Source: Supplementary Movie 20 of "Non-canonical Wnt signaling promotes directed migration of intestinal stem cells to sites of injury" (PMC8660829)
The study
The authors image live, whole-mount intestines of adult female Drosophila ex vivo to study how intestinal stem cells (ISCs) behave in undamaged and damaged gut, and test the signals that may control this behaviour.

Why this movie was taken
To test a recombinant extracellular fragment of mouse Ptk7, the mammalian counterpart of the fly cell-surface receptor Otk, on ISCs. An undamaged control-genotype intestine was dissected and bathed in the protein (1 µg/ml) from 30 min before imaging and throughout. The grey signal is most likely LifeAct-GFP, an actin reporter expressed only in ISCs, so unlabelled cell types and the rest of the tissue look dark; the movie's own description was not available, so treatment and marker are inferred from the text, figure and file order. Single panel, posterior midgut, spinning disk confocal. Frames are 10 min apart; the printed clock (hours:minutes:seconds) runs from 00:00:00 to 02:30:00. No scale bar is visible and the field size is not known.

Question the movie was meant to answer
What do the shape and actin signal of ISCs in an undamaged gut do over time when extracellular Ptk7 is present?

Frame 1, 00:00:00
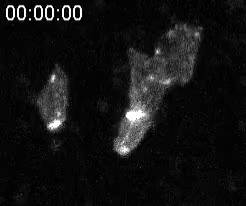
The filmed cells are intestinal stem cells, which sit at the base of the fly midgut epithelium, wedged between large absorptive enterocytes and the basement membrane over the visceral muscle. They divide to replace lost gut cells. In an undamaged gut they are known to be fairly quiet, while after injury they can build protrusions and migrate, and Otk/Ptk7 is reported to provide a cue for this movement [PMC10930971]. Otk, the fly relative of Ptk7, is a kinase-dead Wnt co-receptor; its vertebrate counterpart also acts in planar polarity. The experiment asks whether a free extracellular Ptk7 fragment, without damage, is enough to change stem-cell actin and shape.

At the start, the stem cells already have uneven actin. A solitary, tapered cell concentrates LifeAct (the presumed marker) at one end, with a smaller spot near the other. Beside it, a group of probably two or three touching cells includes a narrow cell with actin at its free tip and a very strong band where it meets its neighbour. That band could be a cell-cell junction, perhaps between recent sisters, or the actin-rich edge of one cell. The broader members hold only weak actin with scattered puncta. No long, thin protrusions are evident. Because the protein was added 30 minutes earlier, this is not an untreated baseline, and one frame cannot show motility.

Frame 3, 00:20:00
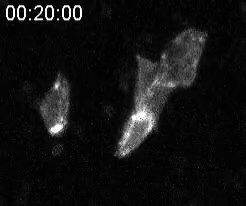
The narrow stem cell in the group is redistributing its cortical actin while its solitary neighbour holds steady. Its intense LifeAct band at the contact with the neighbouring cell weakens, and its tip spot fades. Actin begins to line one flank by 10 minutes and outlines nearly the whole cell by 20. Because the band now runs into this outline, at least part of it probably belongs to the narrow cell's own cortex, although a shared junction remains possible.

The cell's free end also becomes more pointed and reaches slightly farther from the contact. This argues against mitotic rounding and suggests cortical remodelling, perhaps the start of a shape change, but there is no clear protrusion or migration yet. A local focus shift could contribute to the outline. The broader cells keep their shapes, with a faint actin line emerging between them, probably a cell boundary. The solitary cell keeps both its actin foci, so any response to Ptk7 is not uniform so far.

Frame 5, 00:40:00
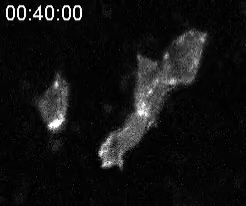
The narrow stem cell now sends out a clear protrusion, turning the earlier cortical remodelling into directed extension. Its pointed free end splits into two short, actin-rich prongs by 30 minutes, then widens by 40 minutes into a blunt, forked front that bulges toward the side of the solitary cell. LifeAct fades from the flanks and concentrates along this front, as expected if actin polymerization is pushing the membrane outward; the prongs may be filopodia-like or points of adhesion with membrane stretched between them.

The cell stays joined to its neighbour, so it is elongating and spreading rather than migrating away. The strong band there shrinks to a compact focus that outlasts the flank actin, which makes a shared junction or the neighbour's edge more likely for that remaining part. The broad cells and the solitary cell largely keep their shapes, so a focus change across the tissue is an unlikely explanation. Ptk7 may be provoking this extension, but without an untreated control the movie cannot show that.

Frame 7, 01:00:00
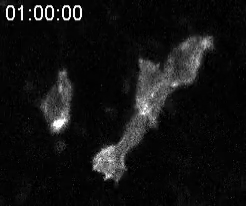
The narrow stem cell keeps driving its front forward while the region behind it thins, so it is becoming a broad head on a stalk. The forked front first fills out into a fan, with a fine spike at one corner, by 50 minutes. By 60 minutes it is a larger, ragged-edged pad with LifeAct spread throughout. This resembles a lamellipodium with short spikes, probably built by branched actin, but cell contents flowing forward could also swell the head. The stalk still reaches the neighbour and the contact focus persists, though more diffuse, so the cell is stretching without detaching. Thinning may reflect rear contraction or simply stretching.

The solitary cell is no longer static: its tapered end extends into a short process as the nearby actin spot spreads into a streak, while its strong opposite focus persists. The farthest broad cell also pushes out a small actin-rich corner. Protrusive activity thus appears in several cells, strongest in one, but the Ptk7 link still needs an untreated control.

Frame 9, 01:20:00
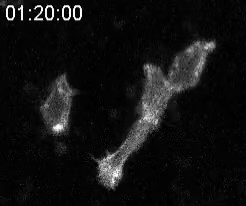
The narrow stem cell has switched from extending its front to remodelling it. Its broad pad turns angular by 70 minutes, with one actin-lined edge and two actin-poor lobes, then draws in to a narrower, tapered head by 80 minutes. LifeAct gathers toward the far tip and flank, and a fine, probably filopodial spike reaches out on the side facing the solitary cell. The tip gains little ground beyond a small drift shared by all the cells, so its lamellipodium-like pad was transient. Weaker branched-actin assembly or local contraction could explain this. The stalk stays attached, with a diffuse actin band at the contact.

The middle cell also narrows, and its join with the farthest cell shrinks to a small neck, suggesting that they are loosening contact, though overlap in depth could mislead. The farthest cell keeps its actin-rich corner as a short knob. The solitary cell's strong focus shrinks, and it shows a faint side spike by 80 minutes, so fine protrusions are not confined to one cell.

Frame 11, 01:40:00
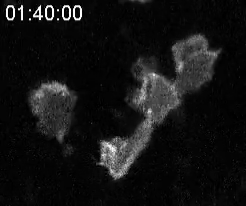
The stem cells switch together from slow remodelling to fast shape change, so activity is no longer concentrated in the narrow cell. That cell is at its longest at 90 minutes, when fine, probably filopodial spikes burst from the outer side of its head. By 100 minutes the spikes are gone and the far tip has recoiled by about two fifths of all the ground it had gained, while an angular, actin-ridged lobe swings out toward the solitary cell. This looks like retraction coupled to choosing a new front. Actin at its contact keeps weakening and is at its faintest at 100 minutes, so a strengthening contact did not precede the recoil.

The solitary cell grows its side spike into a short flared process at 90 minutes, then withdraws it and reverses its actin polarity: its long-lived focus disappears and LifeAct forms a wide arc at the opposite, rounded end, leaving a thin tail. That resembles a migrating cell, but it has mainly widened. Its area rises by about a third from 80 minutes while its summed signal grows only about an eighth, so the cell is spreading. The middle cell pushes ruffled lobes sideways, and the farthest replaces its knob with a broad lobe and a spike; those two still touch. Dim spots in the surrounding tissue keep their contrast, so a focus shift is unlikely to be the main cause.

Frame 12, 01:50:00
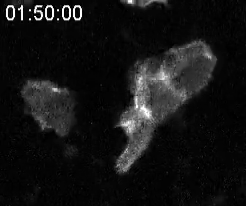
The stem cells abandon the fronts they built ten minutes ago, and the group pulls together. The narrow cell loses its angular head: the far part becomes a slim, blunt process whose tip draws back further, but less than in the previous ten minutes, so its lobe has mainly collapsed sideways. A new actin-rich lobe with a sharp, probably filopodial spike now projects near the contact with the middle cell. It may be the narrow cell's new front or a lobe of the middle cell overlapping it. After weakening for 100 minutes, LifeAct abruptly builds up at that contact and along the adjoining flank of the middle cell, suggesting a reinforced or contracting junction, or new cortex in the middle cell rather than the original band.

The middle and farthest cells now meet along a broad, actin-lined boundary, so their earlier loosening was reversible, or partly an effect of focal depth. The solitary cell loses both its actin arc and its thin tail, becoming angular with a small new edge focus, so its front-rear polarity was transient. Even so, its side away from the group has advanced while the side facing the group has drawn in, shifting its centre by about a third of its original length since 80 minutes. That is the first sign of displacement, but a lobe spreading from a fixed cell body could give the same shift, so it does not show migration.

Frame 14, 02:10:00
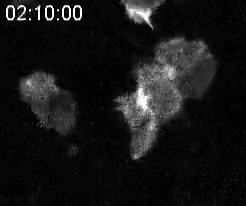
The narrow stem cell is moving its actin activity from its old end to a new side, drawing in its long process while the spiked lobe beside the middle cell grows. The process shortens and swings toward the group, as the lobe's single spike climbs along the group's flank and becomes several fine, probably filopodial spikes by 130 minutes. The lobe lies on the narrow cell's side of the intense contact band, so it is most likely that cell's new front. LifeAct in the band lengthens along the middle cell's flank at 120 minutes, then condenses into a compact patch, perhaps through junctional contraction.

The farthest and solitary cells each separate into an actin-textured lobe and a smooth, actin-poor region, probably the cell body. The farthest cell's lobe broadens from a finger into a fan, but neither body clearly follows. A cell entering at the field edge bears a sharp, actin-rich spike, so protrusion extends beyond these neighbours.

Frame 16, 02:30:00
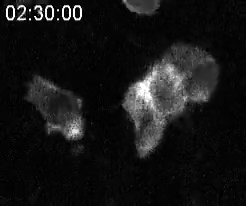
The stem cells end the movie still swapping fronts. The solitary cell reverses polarity again: its actin-textured lobe narrows and dims while LifeAct builds at the opposite, cell-body end by 140 minutes. That end then swells into an actin-rich lobe with a short side prong, the concave edge between them suggesting membrane stretched between adhesions. Its earlier drift away from the group stops and slightly reverses.

The narrow cell's spikes shorten, leaving a broader, angular lobe. Its old process stops shortening, with the tip back at about the reach it had at the start, and briefly lines one flank with actin, so the transfer to a new front is incomplete. The contact band broadens, and actin increasingly outlines the middle cell, consistent with cortical or junctional reinforcement. The farthest cell's fan dims as a patch forms at its other end. The edge cell replaces its spike with one at the opposite corner, then becomes smooth and rounded, probably by retraction, though it is only partly in view.

Over 150 minutes in Ptk7, these cells repeatedly protrude and repolarize without clear division, detachment or sustained migration. In the study's vehicle-treated undamaged gut, two LifeAct-labelled stem cells keep nearly steady outlines, whereas those in an infected gut protrude much as these do. The activity therefore exceeds that quiet example, but attributing it to Ptk7 still needs a matched control protein and more guts.

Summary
Intestinal stem cells lie at the base of the midgut epithelium and are known to be fairly quiet without damage. Here they repeatedly remodel actin, reported by LifeAct (the presumed marker), and change shape.

At the start, actin is concentrated in foci and at one cell contact. The narrow cell outlines its cortex by 20 minutes, builds a forked front by 40 and a ragged pad by 60, probably by actin polymerization. By 80 minutes it is a stalk with a tapered head and a fine spike, and it is longest at 90. By 100 minutes its tip has recoiled by about two fifths of its gain, while the other cells spread and the solitary cell moves its actin to the opposite end. By 110 minutes these fronts collapse, the narrow cell's actin shifts toward a probable new lobe near the contact, and the group becomes more compact. By 150 minutes the narrow cell's tip is back at about its starting reach, and the solitary cell has an actin-rich lobe at its original actin-rich end. Protrusion and retraction alternate, with no clear division, detachment or sustained migration.

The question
The movie answers the descriptive question clearly, but the causal one only in part. With Ptk7 present, stem cells in an undamaged gut form and lose lobes and fine, probably filopodial spikes, stretch, retract and repolarize. The narrow cell extends from 20 to 90 minutes, then retracts as new fronts form. The solitary cell changes its outline by only 5 to 10% per 10 minutes until 80 minutes, then by 26 to 42%. In the study's vehicle-treated undamaged gut, two LifeAct-labelled cells change by roughly 10% without clear protrusions, while infected-gut cells change by 18 to 35%. The late activity therefore resembles the damaged gut, which fits a protrusive response to Ptk7 and makes culture or imaging stress alone a less likely cause. These percentages are only a rough comparison, because image scales differ. A matched control protein is not shown, imaging began after 30 minutes of exposure, and few cells are visible. Dim tissue landmarks keep their contrast through the 90 to 110 minute change, so focus is unlikely to explain it. The solitary cell's centre shifts by about a third of its length relative to a tissue landmark, and less relative to the group, largely as it spreads; migration is not shown.

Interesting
First, actin at the narrow cell's contact fades almost throughout extension, is weakest at 100 minutes when the tip has already recoiled, and is strong again from 110. Its return therefore follows the start of retraction, and is unlikely to have triggered it. The later band also lies along the middle cell's flank and may be a different structure. Junctions and fronts may compete for actin. In frog neural crest, Ptk7 gathers at cell contacts, binds itself through its extracellular domains and is needed for contact inhibition of locomotion [PMC8431534], so the added fragment might disturb contacts. Confidence is low; imaging E-cadherin and myosin with LifeAct, then laser-cutting the contact, would test this.

Second, the solitary cell's late actin-rich lobe forms at the same end as its initial focus, near a faint spot that persists beyond that end. The cell may retain a polarity cue or sense an unlabelled or dim neighbour. Similar faint spots lie elsewhere in the field, so the match may be chance. Confidence is low, because this is one cell; a membrane label for all cells and z-stacks would show what the spot is.

Third, the cells start at different times but speed up together: the narrow cell changes within 20 minutes and the solitary cell only slightly before 80, yet both show their largest changes between 90 and 110 minutes. Receptor level, differentiation state or attachment may set the early difference, while the shared step suggests a common signal or a mechanical or culture change. The timing is fairly certain, its cause unknown; tagged Otk, an enteroblast marker, Otk knockdown and a control protein would help.

